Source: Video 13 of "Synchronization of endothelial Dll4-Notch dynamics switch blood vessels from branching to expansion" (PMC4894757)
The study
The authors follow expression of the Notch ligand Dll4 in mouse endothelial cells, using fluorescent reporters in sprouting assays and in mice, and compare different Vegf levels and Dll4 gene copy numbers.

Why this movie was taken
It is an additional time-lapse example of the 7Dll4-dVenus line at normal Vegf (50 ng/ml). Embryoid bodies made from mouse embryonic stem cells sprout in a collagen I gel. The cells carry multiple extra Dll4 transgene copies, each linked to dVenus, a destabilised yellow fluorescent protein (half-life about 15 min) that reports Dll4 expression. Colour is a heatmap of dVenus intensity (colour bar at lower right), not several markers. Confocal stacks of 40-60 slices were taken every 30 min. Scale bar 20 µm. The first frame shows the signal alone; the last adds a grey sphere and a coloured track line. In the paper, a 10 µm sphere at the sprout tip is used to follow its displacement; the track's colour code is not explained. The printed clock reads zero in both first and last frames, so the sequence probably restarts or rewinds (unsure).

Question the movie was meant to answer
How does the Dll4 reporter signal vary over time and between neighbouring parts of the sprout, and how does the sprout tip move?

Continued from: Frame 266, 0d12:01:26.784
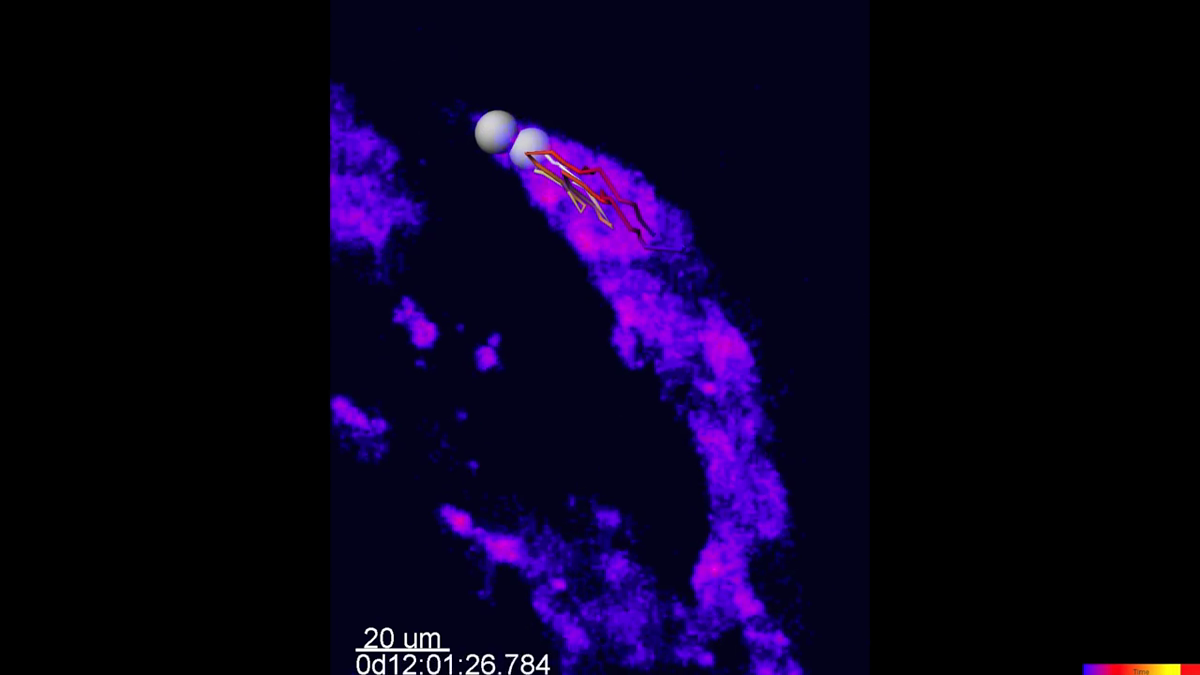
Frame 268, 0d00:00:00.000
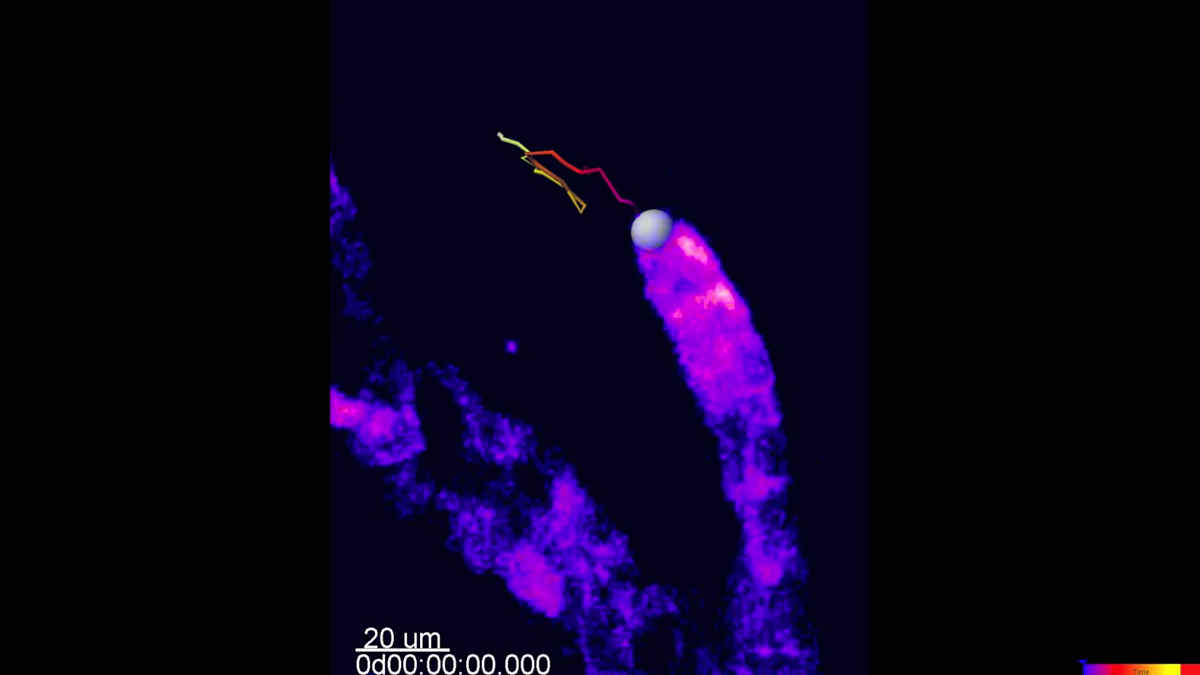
The sprout has not retracted: the clock and neighbouring endothelial structures are back at the first time point, now with one sphere tracking the tip. With track colour running early to late, the tip advances about 32 µm, reverses about 17 µm, then re-extends to end roughly 40 µm ahead. The net rate is again near 3 µm per hour, with more than twice that distance travelled once the small steps back and forth are counted. The re-extension almost retraces the retraction, so the tip may reuse a channel in the collagen or follow a residual thin process, though neither is visible. The track follows a leading edge, not necessarily one cell.

The sphere sits on the inner lobe, exposing a bright dVenus patch within about 5 µm of the outer lobe's edge, almost as bright as the one further back. The lobe that later leads therefore starts beside strong Dll4 expression, although the sphere hides its own edge.

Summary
Endothelial cells extend a multicellular sprout into collagen. In other models, Vegf raises Dll4, and Dll4-Notch signalling restrains neighbours; dVenus here reports Dll4 expression, not Notch activity. At 0 h Dll4 is strongest near the tip, but the two brightest patches fade within about 70 min. One lobe then pulls ahead while its neighbour withdraws and is brighter from about 2 h 50 to 3 h 40. Around 4 h 30 a dVenus-poor neck separates the leader from brighter followers; it is continuous again by 5 h 20 and largely filled by 6 h 10. The tip advances until 5 h 20, retracts by 7 h 25 and re-extends by 8 h 41 as a broad wedge. Dll4 becomes more even across the front, apart from a lasting inner-shoulder peak that is sharpest from about 9 to 10 h. Expressing patches move up the stalk repeatedly: before 3 h 40, between about 5 h and 7 h 50, and from about 10 h to 12 h. Later returns to 0 h are replays with tracking spheres added, not new events.

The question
The movie answers this partly. It clearly shows tip motion: the one-sphere track, coloured early to late, advances about 32 µm, reverses about 17 µm and ends about 40 µm ahead, roughly 3 µm per hour net. Dll4 also clearly varies: displayed signal in the leading 30 µm falls by about 40% by 4-6 h and then partly recovers, while neighbouring structures stay steady on average, arguing against bleaching. Peak signal moves among followers from 4 to 6 h, and the front is fairly even at 10 h 46. Neighbouring regions differ, but no position dominates throughout. Cell borders are unmarked and many changes are probably movement, so it cannot assign fluctuations to single cells, show Notch competition or, alone, reveal a gene-copy effect.

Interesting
1. Bright bodies travel up the stalk more than once. One moves about 40 µm between 5 h 20 and 7 h 25, partly while the tip retracts; another moves about 60 µm after 10 h, at roughly 23-42 µm per hour, far faster than the tip's net rate. They could be Dll4-expressing cells recruited from the base, as aortic explant sprouts require (PMC6594931). I am fairly confident it is migration. Mosaic nuclear and membrane labels would separate this from an expression wave.

2. The tip re-extends almost along its retraction path (7 h 25 to 8 h 41). A collagen channel or residual process could guide it. The route is clear, the cause a guess. Collagen reflection imaging with a membrane marker, or laser ablation of the path, would test this.

3. Neighbouring strands break into rounded bodies by about 4 h, some still bright hours later. With a 15 min reporter half-life, this suggests living, retracted cells, or at least continuing reporter synthesis, but autofluorescent debris could also stay bright, especially in the small pieces that never move. I am moderately sure for the bright piece that travels, unsure for the rest. Live caspase and membrane-integrity dyes, with an unlabelled control sprout, would distinguish these.

